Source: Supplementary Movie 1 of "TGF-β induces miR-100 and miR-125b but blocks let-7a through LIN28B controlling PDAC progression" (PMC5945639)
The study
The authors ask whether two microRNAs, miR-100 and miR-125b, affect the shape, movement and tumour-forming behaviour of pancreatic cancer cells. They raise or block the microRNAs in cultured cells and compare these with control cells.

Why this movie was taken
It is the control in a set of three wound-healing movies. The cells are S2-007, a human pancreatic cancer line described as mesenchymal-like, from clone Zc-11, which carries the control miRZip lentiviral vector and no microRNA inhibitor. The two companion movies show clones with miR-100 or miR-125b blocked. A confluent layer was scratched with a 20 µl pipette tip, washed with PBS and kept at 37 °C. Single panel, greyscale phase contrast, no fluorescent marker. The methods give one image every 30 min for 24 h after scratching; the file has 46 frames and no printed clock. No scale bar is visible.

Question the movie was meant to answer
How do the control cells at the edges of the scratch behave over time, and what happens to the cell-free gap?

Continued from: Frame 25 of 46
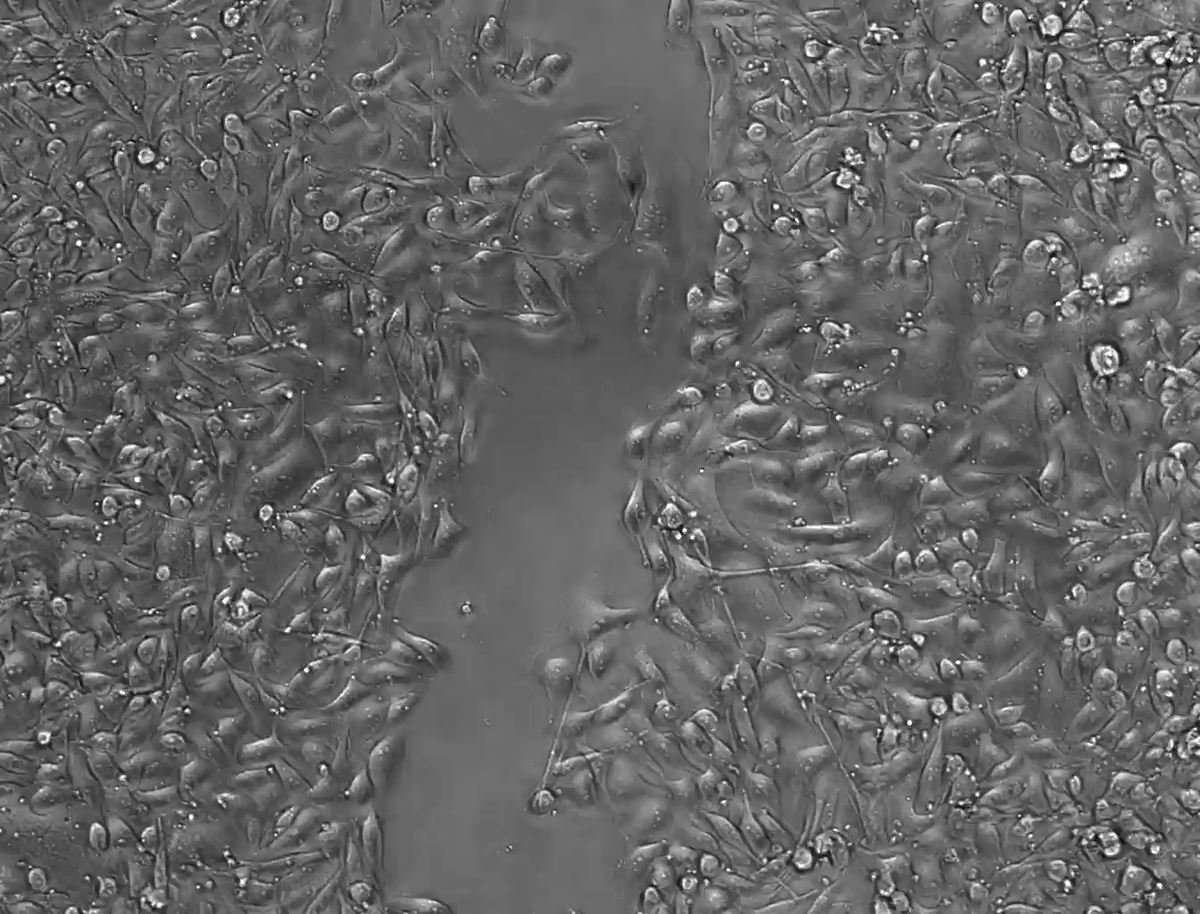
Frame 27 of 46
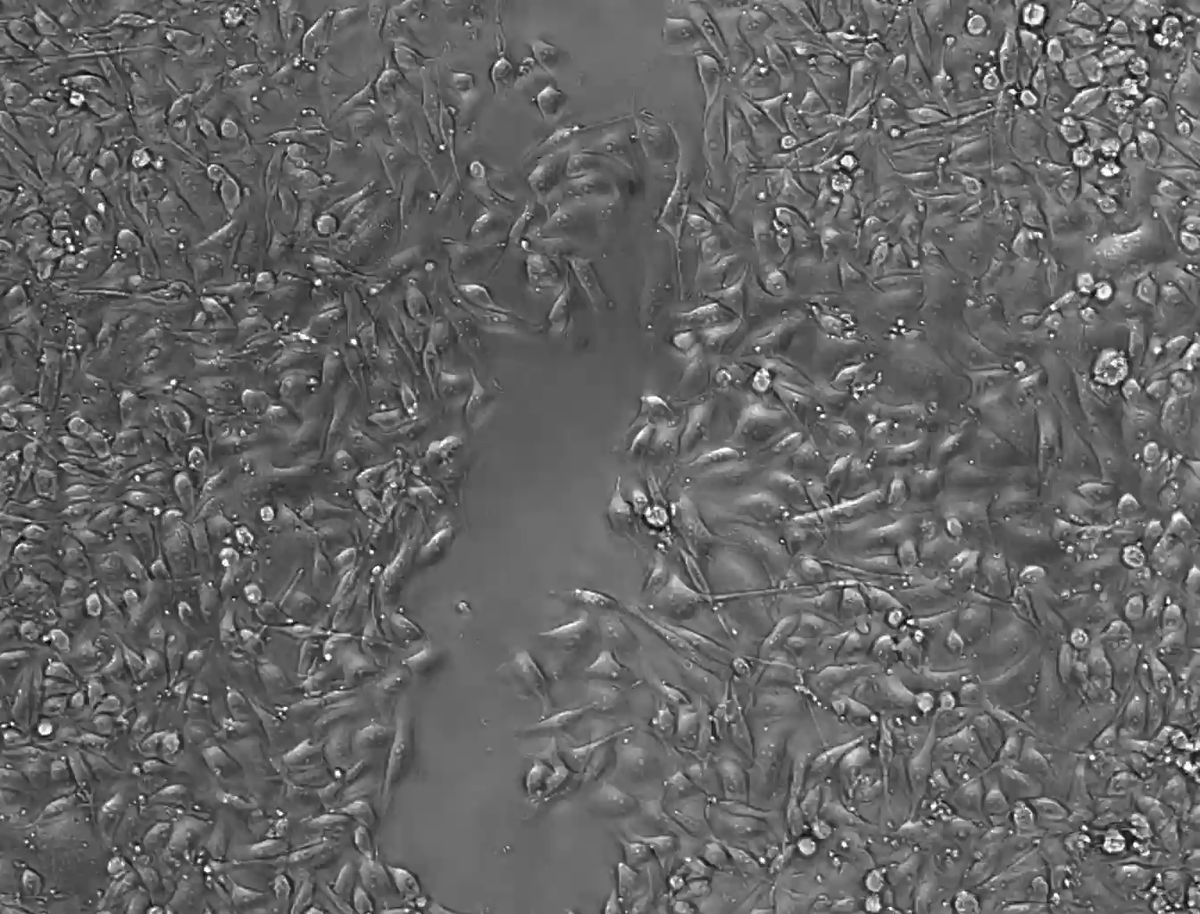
S2-007 cells from the two fronts now appear to meet in the upper gap, while the lower gap stays open and narrows only slightly. Thin spindles span from the left lobe to the opposite front, whose cells also move in. The resulting bridge largely cuts off a pocket above it, though narrow cell-free spaces remain. Contact does not show that stable junctions have formed.

Below the pointed margin, cells lengthen into parallel spindles extending toward free space. This suggests coordinated front-rear polarity, perhaps guided by neighbours.

The wedge's long process persists for half an hour and then disappears. Its lower cell spreads almost in place, while a rounded cell near its upper end becomes a spindle farther into the gap. I called the process a possible tail, but it may have been a tether between these cells; release under tension fits either.

The left middle and lower front gains almost nothing, and the beaded clump shifts slightly gapward with its neighbours, probably carried passively.

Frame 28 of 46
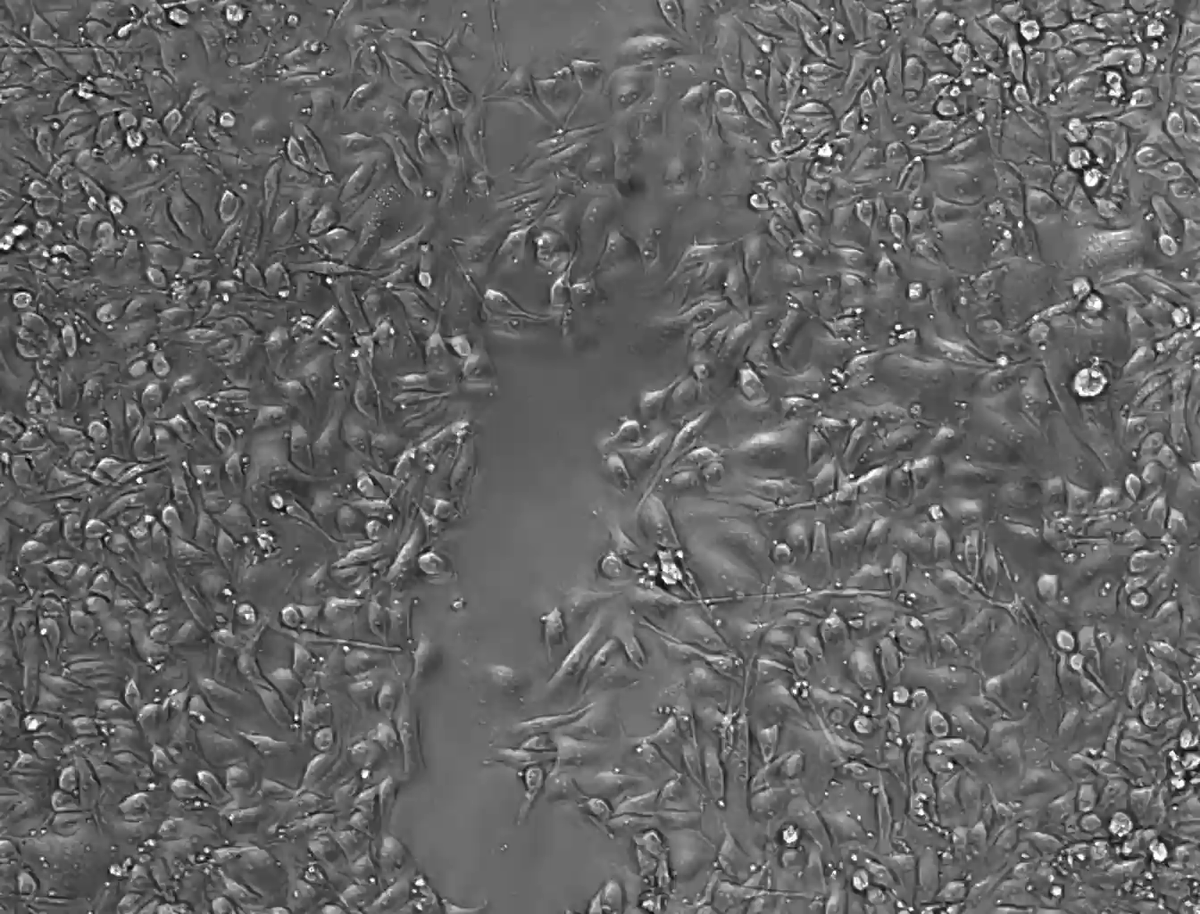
S2-007 cells from both fronts now fill much of the narrow space left in the upper bridge and extend it upward into the pocket, turning a thin contact into a more continuous patch. The bridge's lower margin hardly moves, so most cells here are filling in around existing neighbours, though phase contrast cannot show whether they have formed junctions.

The lower gap narrows by perhaps 15–20%, with both fronts contributing. The spindles below the pointed margin no longer lie in parallel but splay toward the gap, so the coordinated polarity I suggested was brief or local. The lower wedge sends several cells forward, and one faint, flattened cell lies ahead of them with no clear link to the layer.

So many cells change shape and place, even deep in both layers, that images are probably missing again; the rate should not be read as a surge. A long straight process and broad flat cells largely persist while smaller cells rearrange around them. The beaded clump shifts along the edge and looks more fragmented, consistent with dying cells.

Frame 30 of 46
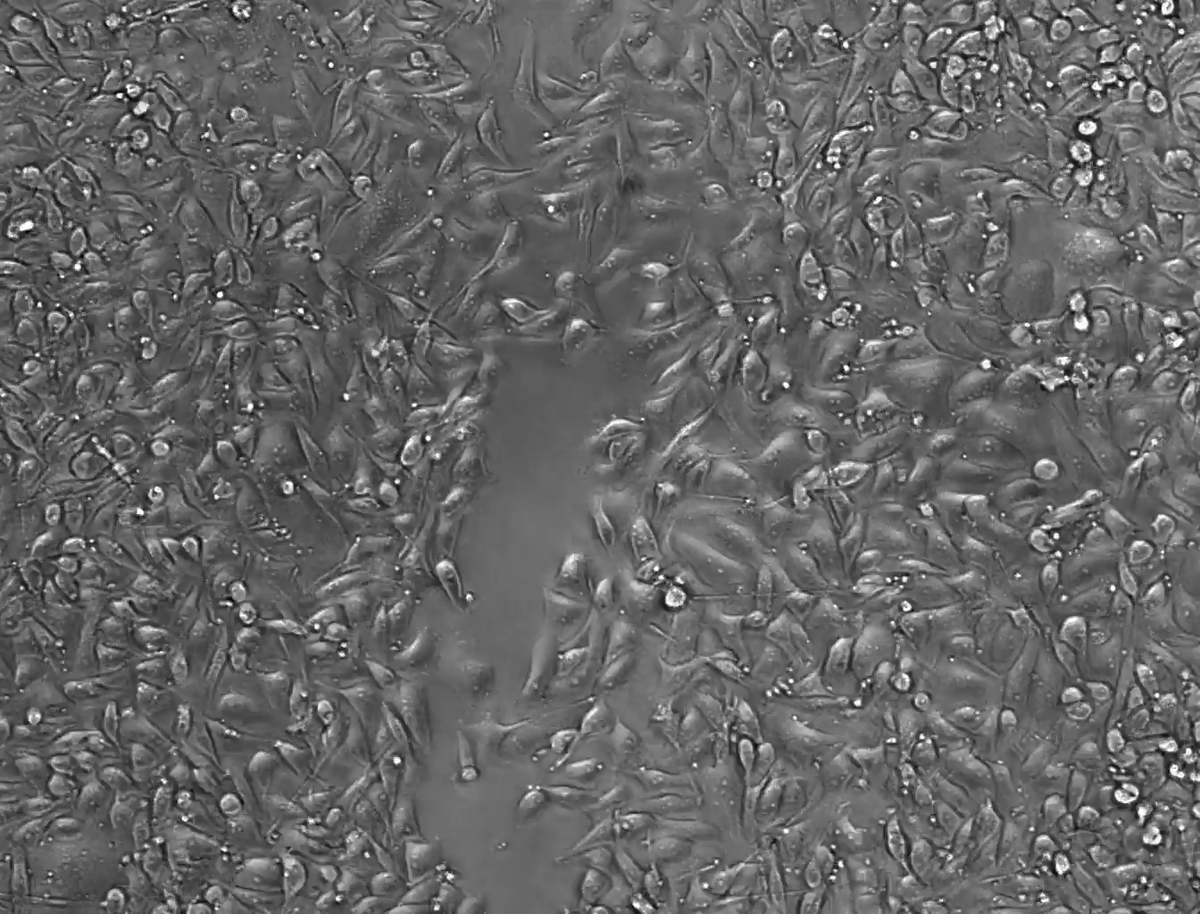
S2-007 cells keep closing the wound unevenly. Cells crawl in from above and the sides to fill most of the pocket over the bridge, while the bridge's lower margin again hardly moves and a small smooth space inside the bridge roughly doubles. The lower gap loses about a third of its area, mostly from the lower wedge, which nearly reaches the left front with a thin leader. The faint flattened cell ahead of it holds still, then moves toward the left front, so it is probably motile and weakly attached to its neighbours.

Above the wedge, splayed spindles regroup into a column lying along the edge, more than across the gap. This again suggests brief, locally set polarity. The upper part of the left front barely gains, although one rounded edge cell stretches a pointed tip into free space.

Deep in the right layer, a large phase-bright rounded cell becomes lobed, then breaks into small bodies, consistent with apoptosis, though a loosening clump could look similar. The long process I called persistent now thins and fades.

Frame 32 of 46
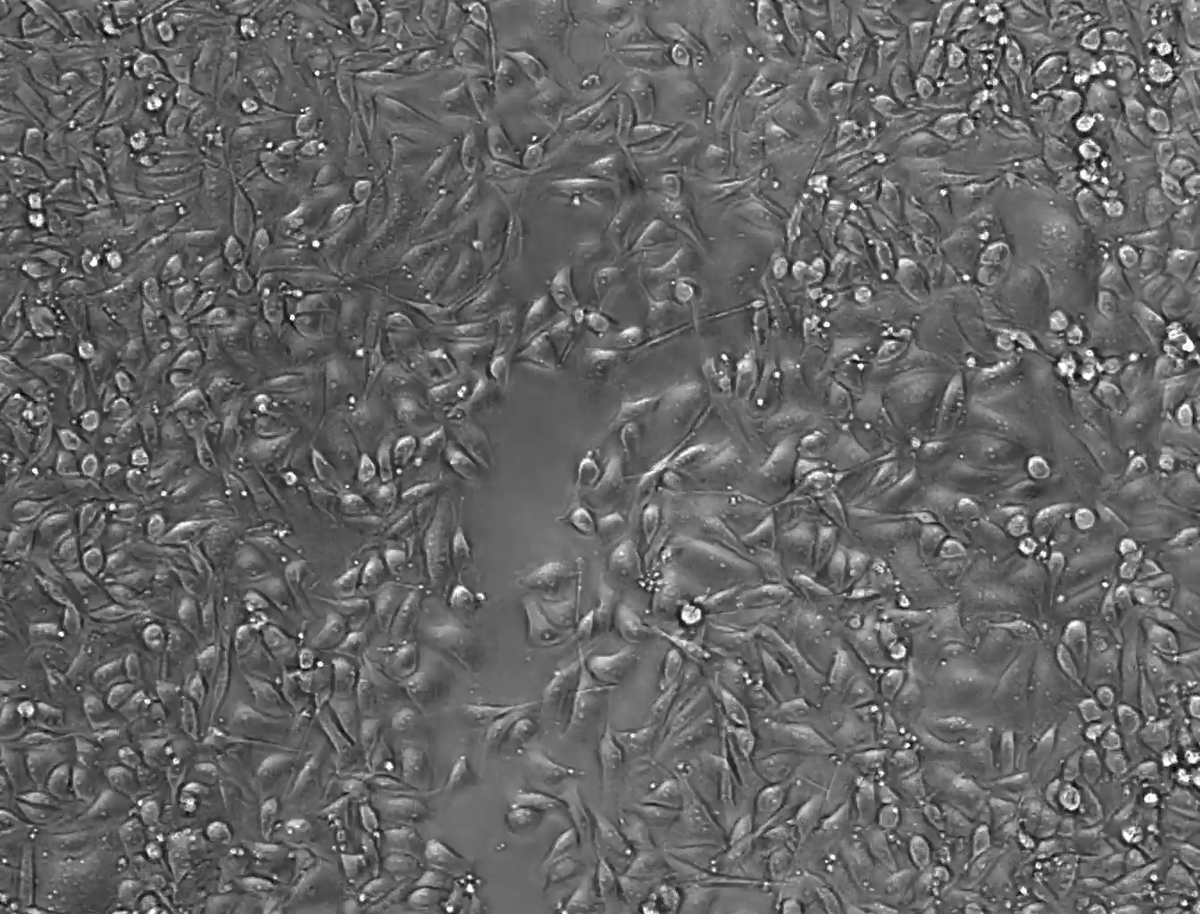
S2-007 cells narrow the wound most at its lower end in this hour: cells from both fronts crawl inward and take up perhaps half the remaining space, spread over both steps. A star-shaped leader and a neighbouring spindle stand in the lower gap and pinch it toward two openings. The middle gap loses about a third. The faint flattened cell reaches the left front and becomes hard to distinguish from it. It probably attached there, so it looks less like a lasting escape.

At the upper right front, spindles first form a curved rim, then separate into compact cells with short processes, with little net advance. Below them, plump leaders flatten into broad cells with thin, concave margins, suggesting that spreading and new adhesion cover space as well as crawling.

The bridge's lower margin, previously stalled, gains slightly, but the smooth space inside the bridge grows by about half. On its right, cells move away beneath a long straight process and leave sparse substrate, so contact there has not produced a stable sheet. The left-front cell with the pointed tip becomes compact without advancing, so its protrusion probably failed to hold.

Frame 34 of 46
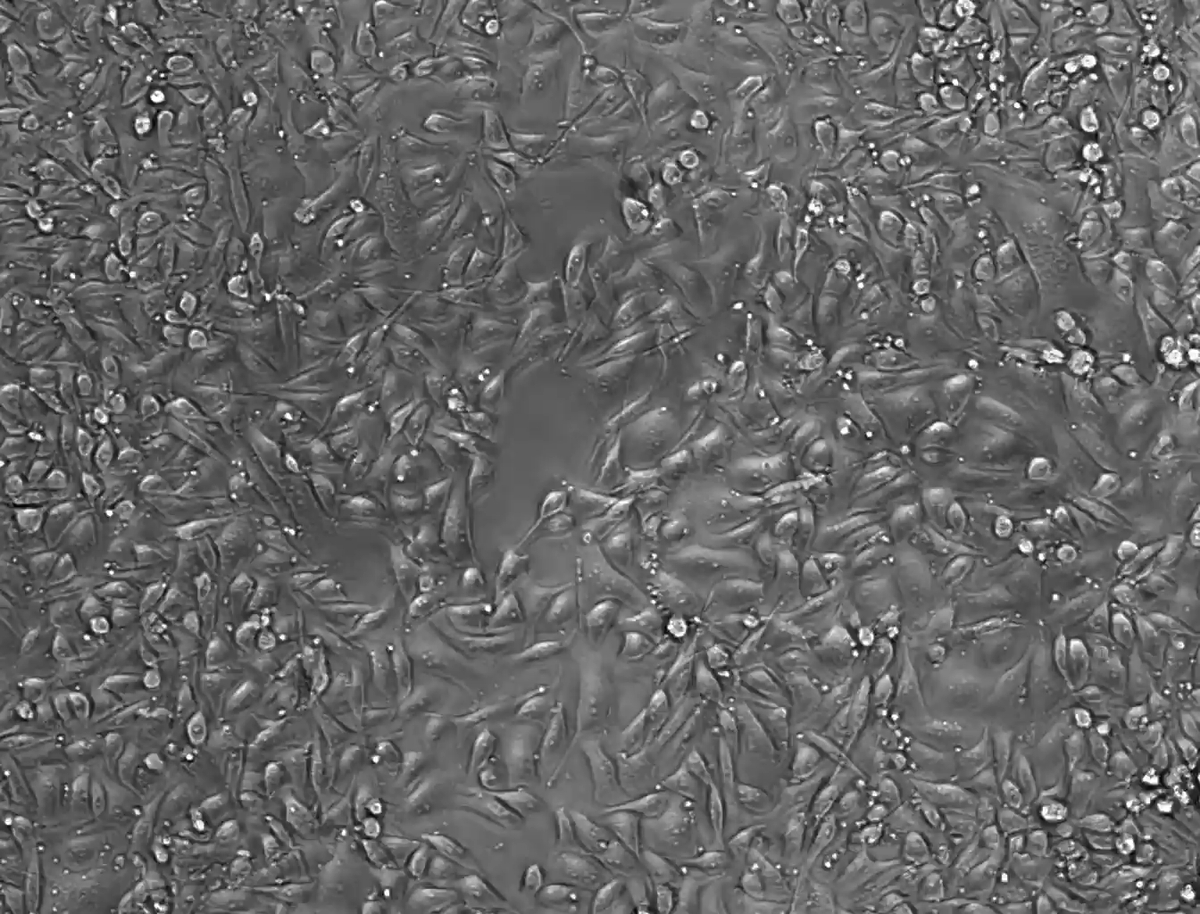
S2-007 cells from the two fronts meet again lower down, building a second bridge that turns the middle gap into an enclosed pocket and leaves only small openings below. Most of this crossing happens in the first half hour, with broad wedge cells and left-front cells both moving in; neighbours then fill around them.

Two compact right-front cells lengthen obliquely across the gap. By the end, a thin process appears to connect one leading cell to another beside the left front, although it could be a tail rather than a new contact. The pocket's upper margins change little, so closure comes mainly from its lower end.

The first bridge, in contrast, partly reopens: the smooth space within it widens by about half again, mostly in the first half hour, to about half the pocket's area, as bordering cells draw aside. It may be bare or very thinly covered. The bridge's long straight process disappears in the second step while cells refill the sparse area beneath it, so that opening was temporary. Behind the left front, another sparse patch widens, probably because cells leave faster than followers replace them. This fits loosely coupled migration, without stable junctions having sealed the first contact.

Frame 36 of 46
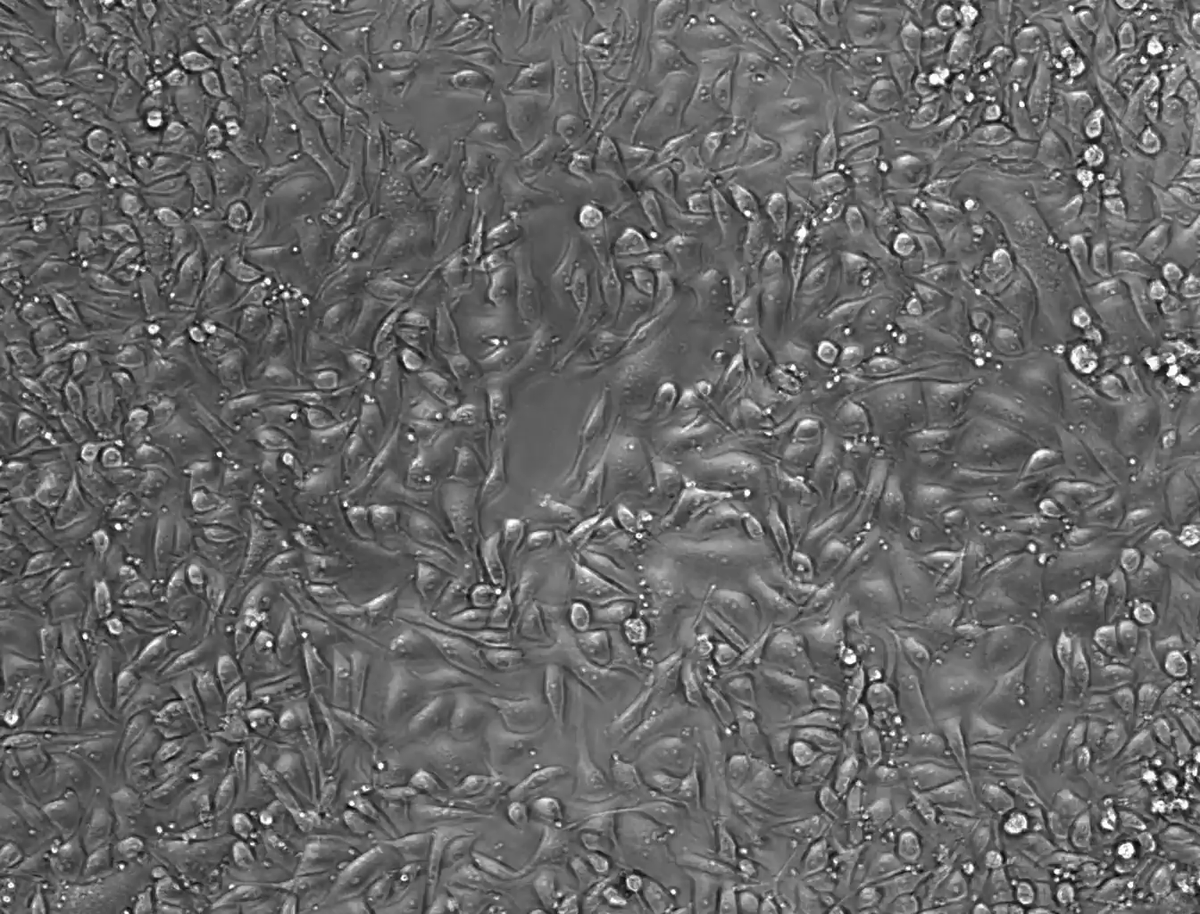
S2-007 cells shrink the enclosed middle pocket by about 40% in this hour, mainly from below and in both steps. There, the thin process between the two cells shortens and then disappears as bodies gather along the lower margin. It was a short-lived tail or tether rather than a lasting contact. The upper margin again hardly moves. On the right, a slender spindle lies along the edge instead of crossing it, so the remaining space does not orient every bordering cell.

The space that had reopened in the first bridge closes faster: cells enter it, mostly from its right, and it loses about three-quarters of its area, most of that in the first half hour. One cell beside it is now round and phase-bright, possibly entering mitosis, though detachment could look the same.

The sparse patch behind the left front largely refills, so it was a temporary lag in followers. Right of the bridge, spindles depart and a broad, very flat, granular cell becomes visible, probably covering much of the area by spreading. Cells are now redistributing within the layer as well as closing holes.

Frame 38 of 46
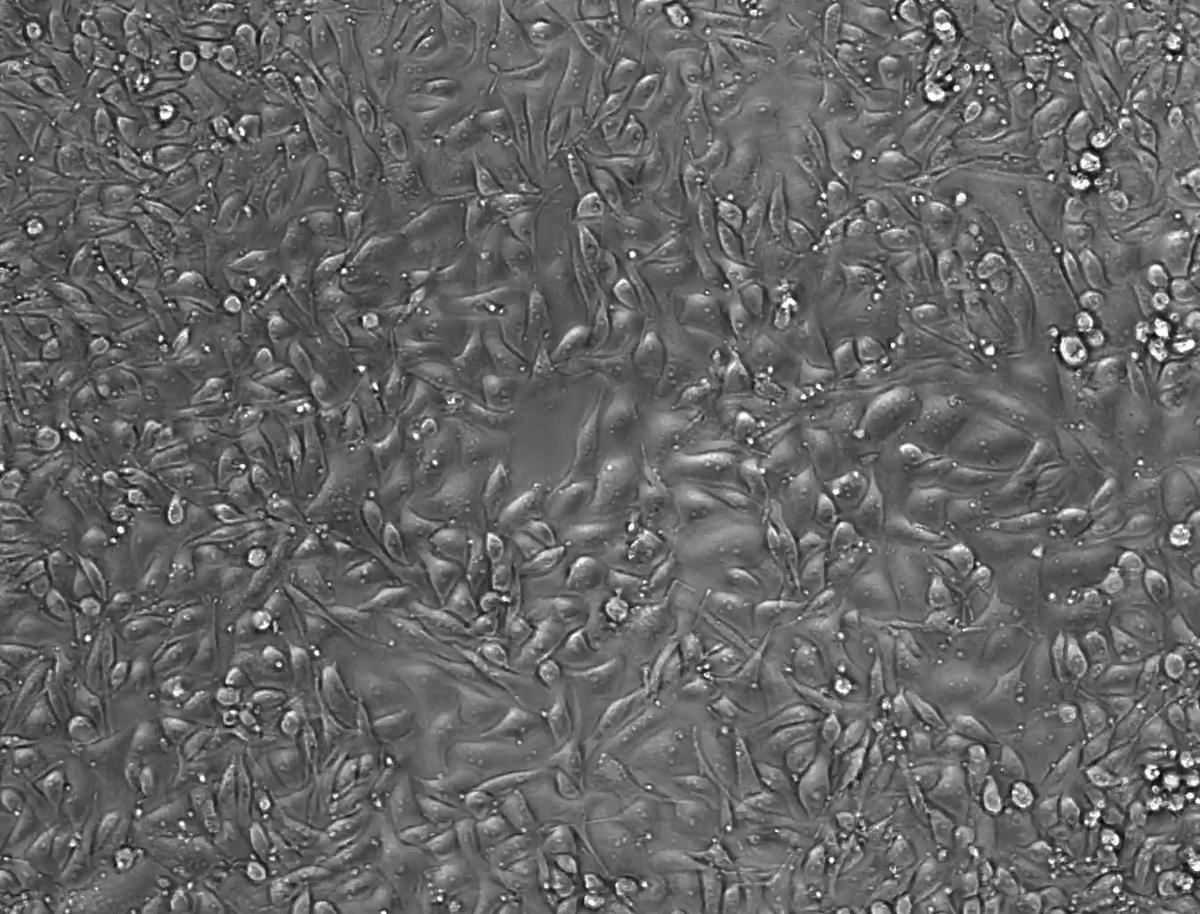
S2-007 cells leave only two small openings, and closure continues chiefly from the pocket's lower side. The pocket shrinks by about 40%, more in the second step. There, angular, bright spindles give way to broader, flatter cells, so spreading probably now contributes alongside crawling. The slender spindle on the right margin keeps its place and orientation, again showing that free space does not recruit every bordering cell.

Above the bridge's lower margin, neighbours narrow the other opening to a slit. The rounded cell beside it stays round for half an hour, then becomes pear-shaped and attached without visible daughters. I suggested mitosis, but temporary rounding and re-spreading now looks more likely, although a division could be missed between images.

Below the pocket, a large bright cell appears beside beaded debris, then gives way to a granular clump, possibly a dying cell. Just below that, the round granular cell from the old beaded edge clump is still there, still neither spreading nor migrating. Cells around it change places throughout the layer, so near-closure has not halted movement.

